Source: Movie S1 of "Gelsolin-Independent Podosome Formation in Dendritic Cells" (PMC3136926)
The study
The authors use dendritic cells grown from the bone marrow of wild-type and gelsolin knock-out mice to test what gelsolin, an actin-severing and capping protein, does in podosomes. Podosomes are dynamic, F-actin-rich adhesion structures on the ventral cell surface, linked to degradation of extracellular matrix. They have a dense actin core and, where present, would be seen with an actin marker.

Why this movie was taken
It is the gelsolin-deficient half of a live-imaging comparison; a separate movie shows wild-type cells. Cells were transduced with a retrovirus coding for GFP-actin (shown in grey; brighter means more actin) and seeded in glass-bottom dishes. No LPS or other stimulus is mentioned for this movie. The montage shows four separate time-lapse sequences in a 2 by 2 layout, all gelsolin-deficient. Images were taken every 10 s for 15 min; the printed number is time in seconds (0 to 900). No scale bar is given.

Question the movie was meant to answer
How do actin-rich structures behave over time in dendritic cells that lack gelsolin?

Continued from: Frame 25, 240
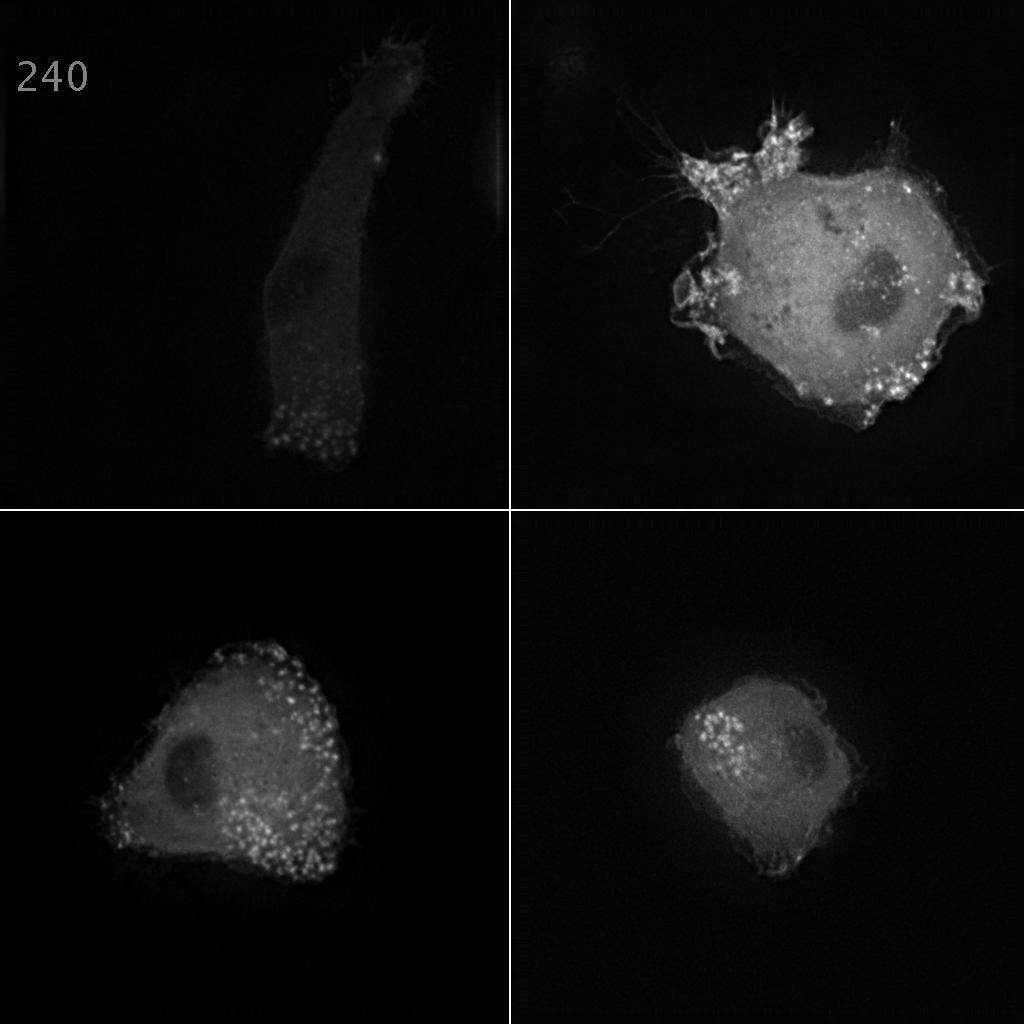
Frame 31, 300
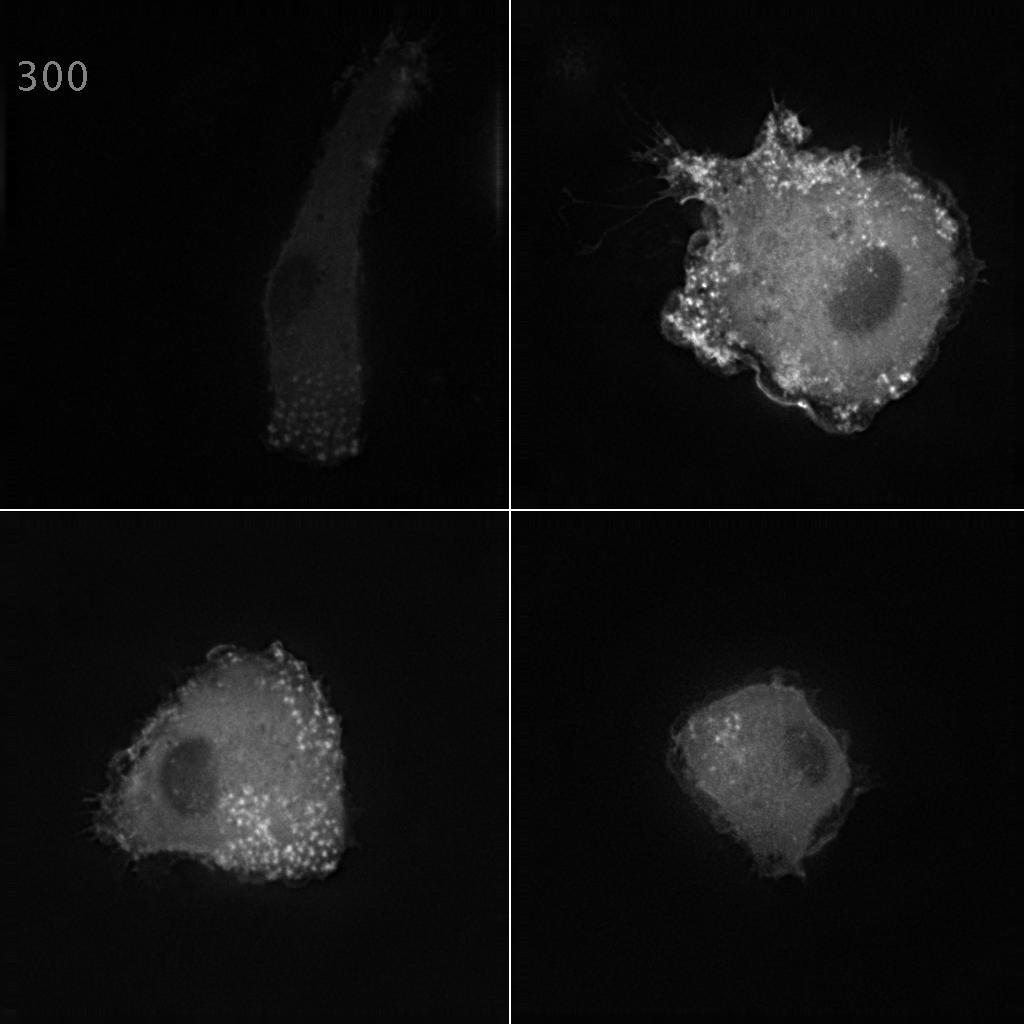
Gelsolin-deficient cells can strip a podosome cluster of much of its actin within about half a minute. The small cell's cores dim from the first 10 s and lose more than half their actin by about 30 s; roughly 20 weaker cores then remain in place to the end. Its edges stay sharp and its diffuse actin does not fall but brightens slightly, so disassembly returning actin to the pool is likelier than a focus shift, perhaps through cofilin severing and reduced Arp2/3 nucleation. This completes a slow decline from the cluster's early peak and qualifies my earlier view that clusters simply outlast edge remodelling.

The large cell does the opposite at its flank. Its folded loops give way within 20 to 40 s to a dense group of discrete dots that lasts to the end, suggesting podosome assembly, although collapsed ruffle actin could look similar. Actin patches also spread from the knob along the adjoining margin, and a thin lamella beyond the flank folds into a bright rim. The row I favoured as podosomes thins, so it too turns over.

The triangular cell keeps both groups while its spiky corner loses bright dots and the edge beside its nucleus ruffles. The elongated cell's cluster persists.

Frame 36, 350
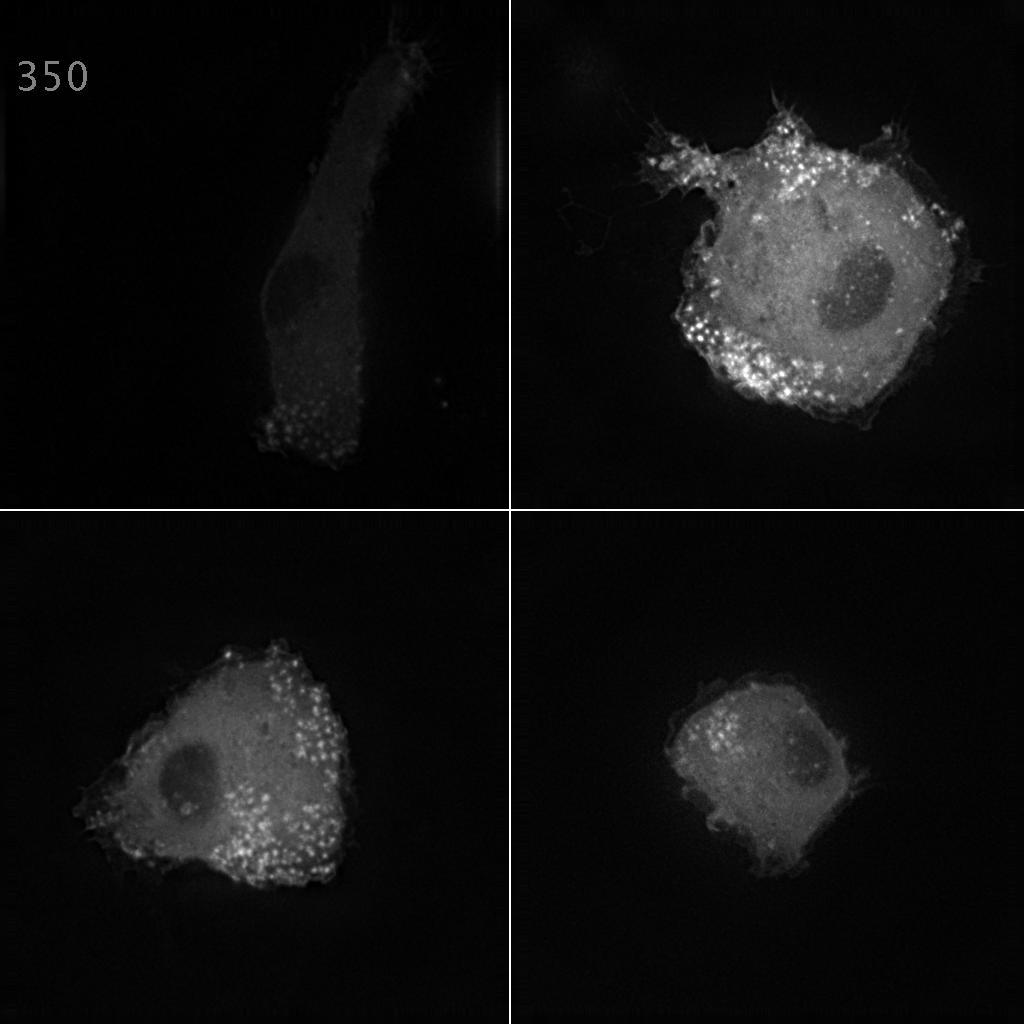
One gelsolin-deficient cell builds a podosome-like group quickly while another barely starts to restore the cluster it lost. The large cell extends its flank group along the adjoining margin. There the bright rim flattens by about 20 s, a dense actin mass replaces it, and this resolves into crowded, discrete dots. That strengthens the podosome reading, with ruffle actin or its monomers possibly feeding new cores. Actin near the knob also separates into dots, while dots on the opposite margin thin out.

The small cell's cluster stays depleted. Scattered dots appear near its edge after about 20 s, then a compact but weak group forms at the old site, still well below its earlier actin level, so recovery is only partial. In other dendritic cells, β2 integrin outlasts the actin cores and new cores can form at the same sites (PMC4179490); a surviving integrin framework could therefore hold this place, but no adhesion marker is shown here.

The triangular cell keeps both groups, but its band broadens inward and its spiky corner pushes out slightly. The elongated cell keeps its cluster, with dimmer cores, as one corner of its broad end forms a small spiky protrusion.

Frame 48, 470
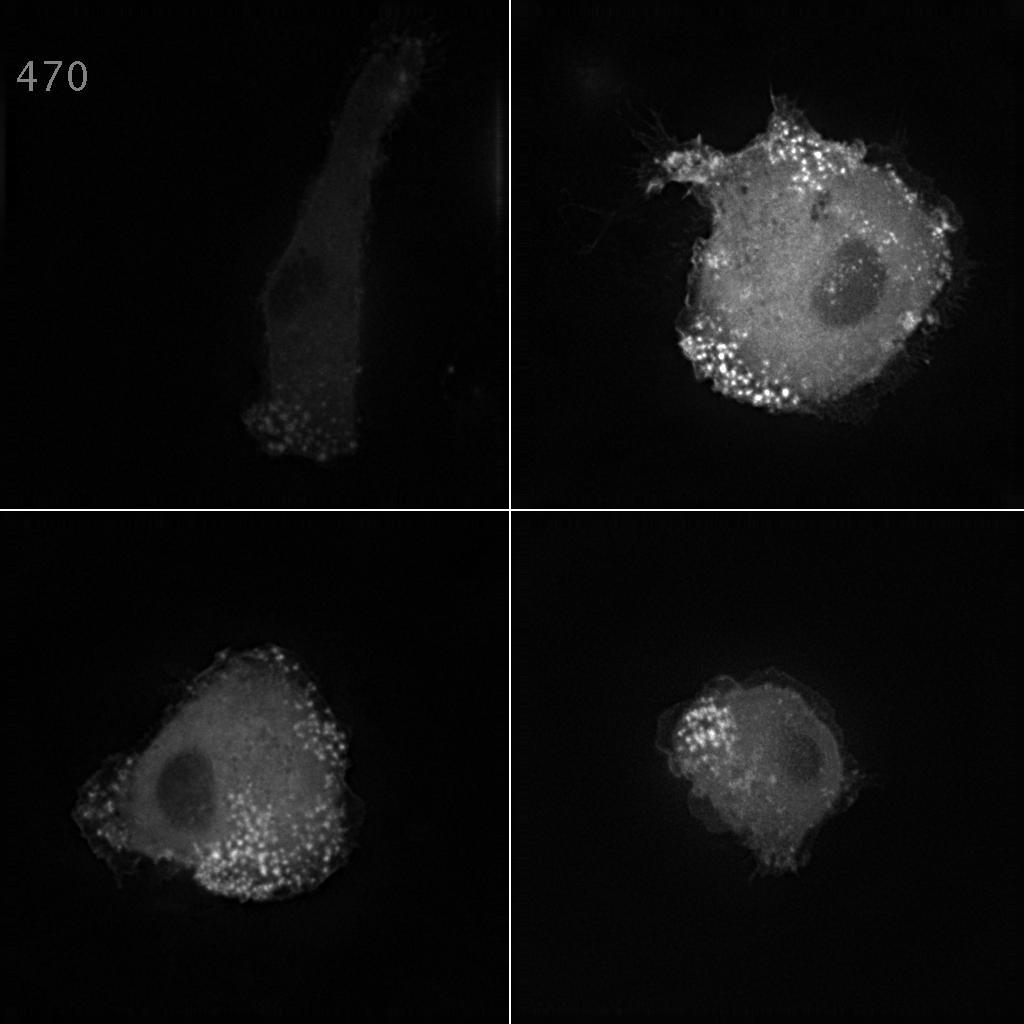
Over two minutes, the gelsolin-deficient cells assemble podosome-like clusters and then prune them, so cores can grow, separate and disappear without gelsolin. The small cell rebuilds the cluster it lost: its cores stay weak for about 50 s, then core actin more than doubles between about 400 and 470 s at nearly the same site. Diffuse actin in the cell body falls as the cores brighten, which fits WASP-Arp2/3 nucleation drawing on the monomer pool, though bleaching may contribute. Thin lamellae spread around the cluster and weaker dots appear toward the nucleus.

In the large cell, the crowded flank actin resolves within about 60 s into bright, discrete cores, strengthening the podosome reading. Its extension along the adjoining margin is lost, and the remaining cores become fewer and more widely spaced. The group beside the knob tightens into distinct cores, then loosens, while the knob narrows into a compact stub, probably by contraction.

The triangular cell thins its marginal band but rounds its spiky corner into a lobe filled with discrete dots. These may be a third podosome group, unlike the earlier transient actin there, though their lifetime is still untested. The elongated cell's cores now crowd its widened corner protrusion and dim across the rest of its broad end, so adhesion can follow the advancing edge.

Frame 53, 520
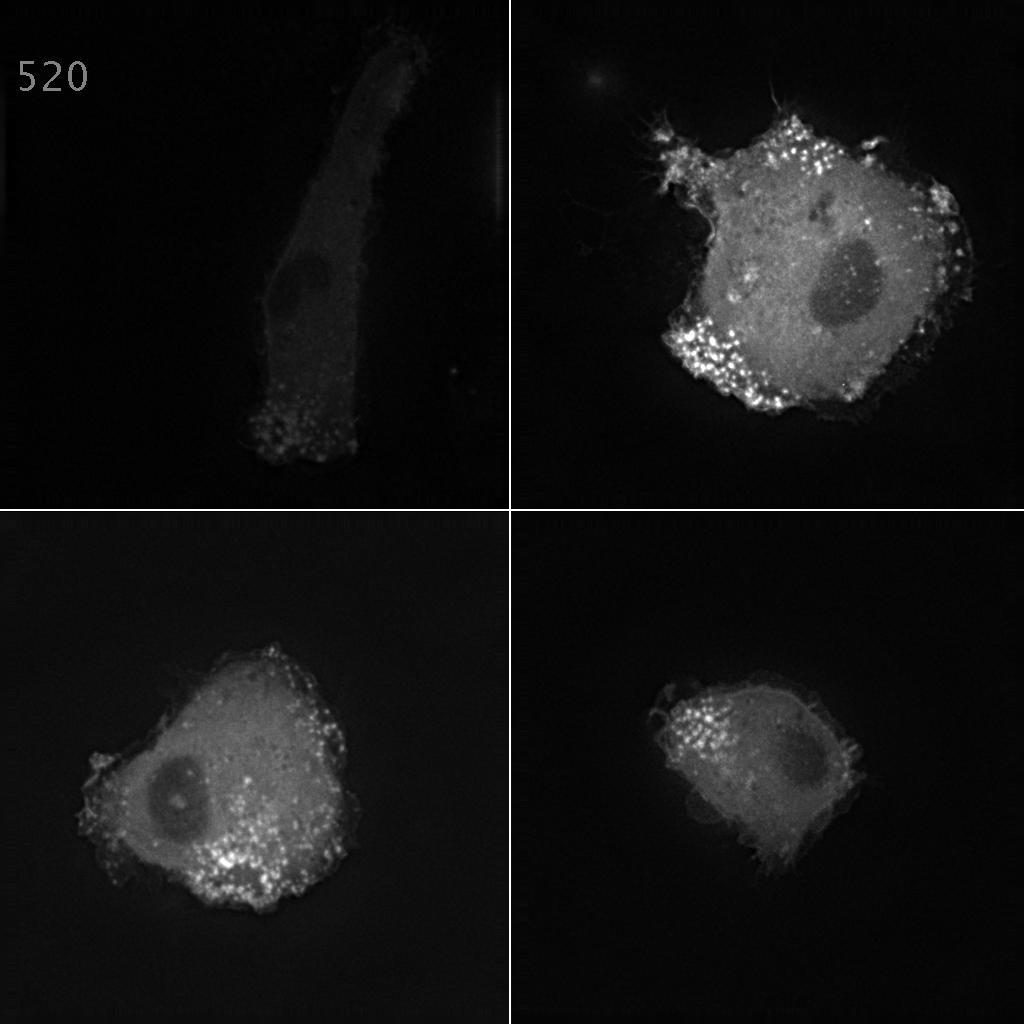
The gelsolin-deficient cells now add cores in one podosome group while dismantling them in another, so turnover appears to be controlled locally. The triangular cell's corner lobe loses most of its discrete dots within about 30 s and folds into ruffles, so the possible third podosome group I noted was short-lived or not podosomal. Its ventral group persists but opens a core-poor gap ringed by cores, with the brightest toward the nucleus; local disassembly, perhaps by cofilin, or outward rearrangement could produce this. A spot over the nucleus grows during the last 20 s, more likely an actin patch above or below it than nuclear actin.

The large cell packs its flank group into denser, brighter cores as the margin between flank and knob draws inward, perhaps because this adhesion anchors contraction. The group beside the knob shrinks, and a separate actin patch forms farther inside the cell. The small cell's cluster loosens as nearby lamellae withdraw; the elongated cell's cluster holds.

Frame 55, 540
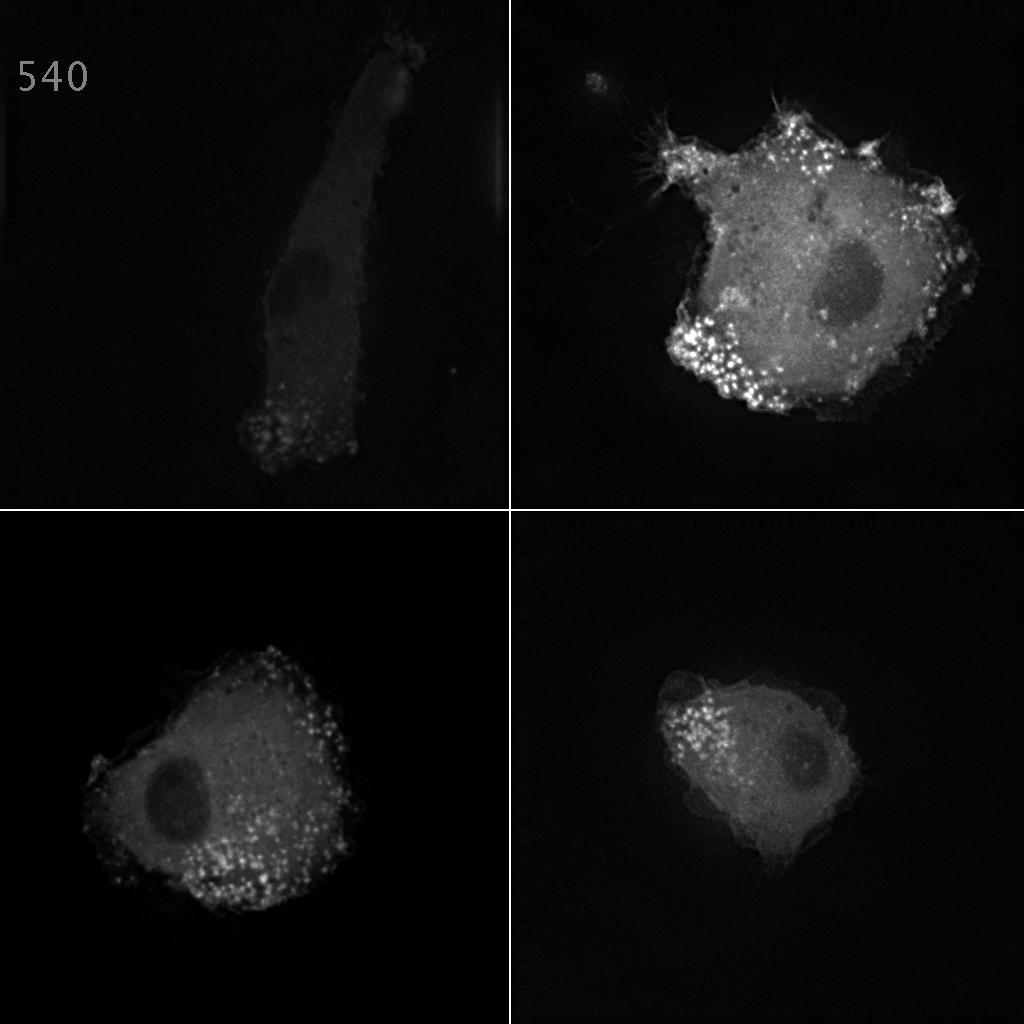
The gelsolin-deficient cells keep most podosome cores in place over 20 s while short-lived actin around them disappears. In the large cell, crowded flank actin separates into larger, well-spaced cores, probably as each one consolidates and overlying ruffle actin clears. The separate patch inside the cell shifts toward this group, so it may be a mobile ruffle or a membrane-associated actin structure rather than a fixed adhesion. Dots over the nucleus fade, and the knob condenses with fine spikes radiating from it.

The triangular cell loses the spot over its nucleus within 10 s, supporting a transient patch, though a focus change could contribute. Its ventral cores become more evenly bright and the core-poor gap narrows, suggesting local reassembly or rearrangement; overall dimming there tracks a darker background. Its corner ruffles also thin.

The small cell unfolds curled ruffles into rounded lamellae beside its cluster and its nucleus, while the cluster persists. The elongated cell pushes its broad corner outward with cores inside it, again linking adhesion to protrusion.

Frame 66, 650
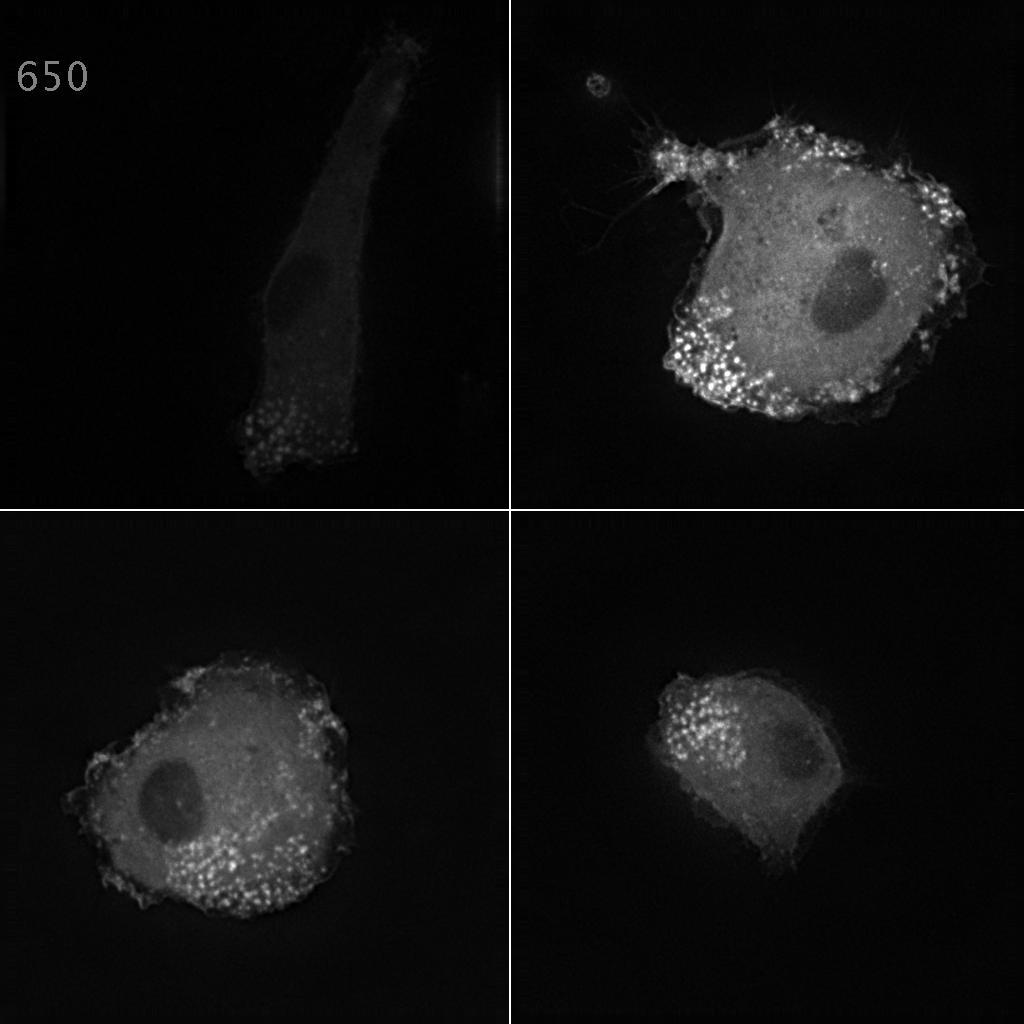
Over nearly two minutes, the gelsolin-deficient cells consolidate their main podosome groups while losing cores elsewhere, so turnover stays local. The triangular cell keeps its ventral group, but cores between it and the marginal band thin out from about 40 s. The band itself breaks into small patches as ruffles spread around much of the edge and the cell enlarges its footprint by nearly a tenth. Local disassembly, perhaps by cofilin, is likelier than a focus shift because the ventral cores stay sharp.

The small cell enlarges its rebuilt cluster toward the nucleus with bright, well-separated cores, while its rounded lamellae withdraw and the edge beside the nucleus draws into a point, probably by contraction. That cluster has now lasted nearly four minutes since it regained bright cores, although few individual cores can be followed that long.

The large cell keeps its flank group, whose cores spread slightly inward, while the group beside the knob loses about a third of its actin. The separate inner patch brightens by 40 s, then fades by 60 s, supporting a transient structure. A ruffled corner near the nucleus resolves into dots, possibly new podosomes. The elongated cell's cluster persists with clearer spacing.

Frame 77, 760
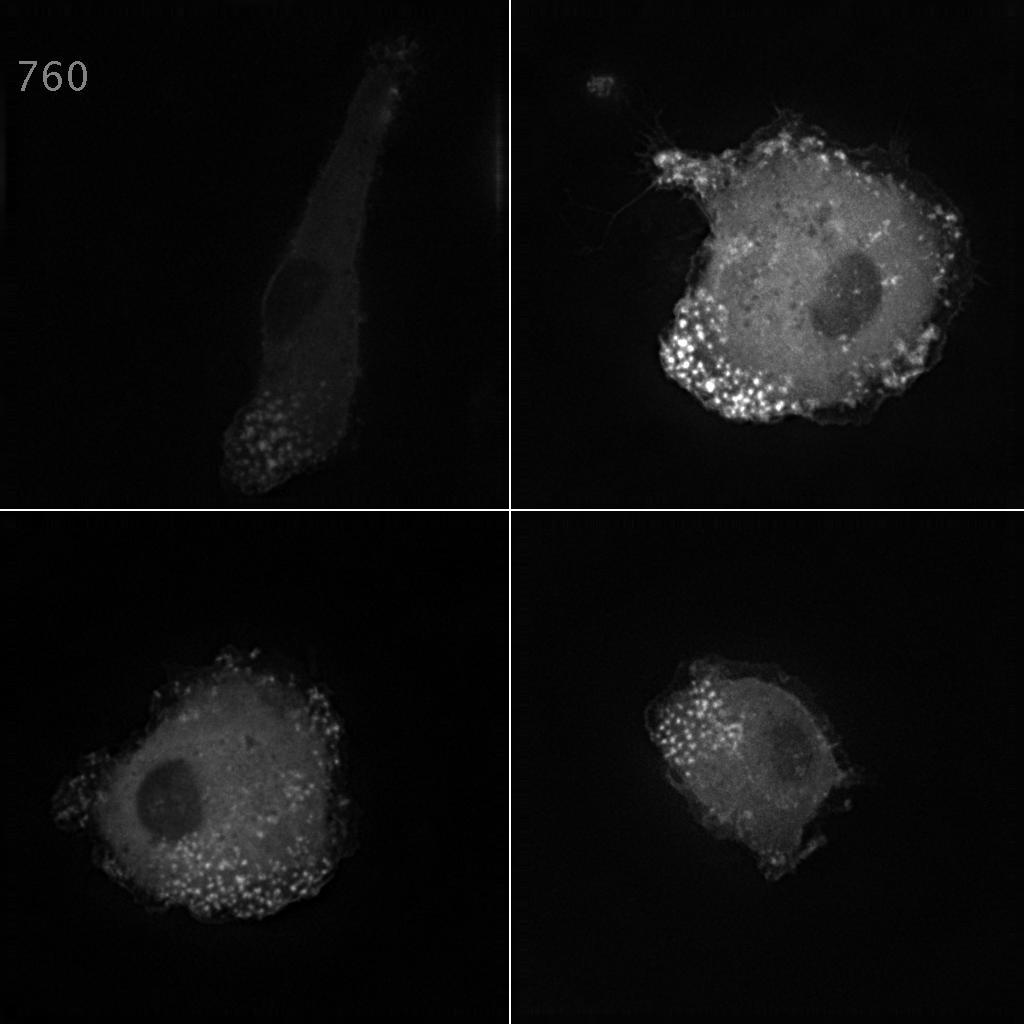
Gelsolin-deficient cells keep their largest podosome groups while re-forming cores in some places and losing them in others. The triangular cell spreads its ventral cores into a more even carpet, and from about 50 s small dots reappear between it and the marginal band, where cores had thinned. This suggests renewed WASP-Arp2/3 nucleation at a depleted site. Its ruffles beside the nucleus largely clear, then an actin-flecked, core-poor lobe pushes out at the nearby corner late in the interval.

The elongated cell advances its broad corner into a rounded lobe filled with cores while its nucleus hardly moves. New assembly probably carries the cluster forward, though most individual cores cannot be traced.

The large cell strengthens its flank cores, but the dots I called possible new podosomes on the opposite margin become sparse, so they were short-lived whatever their identity. Dots near its nucleus reappear, again consistent with transient patches. The small cell's cluster brightens for the first 30 s, then dims by about a third and loosens: cores facing the nucleus fade by about 70 s, and a small bright group re-forms there by the end. Its lower tip regains ruffled actin.

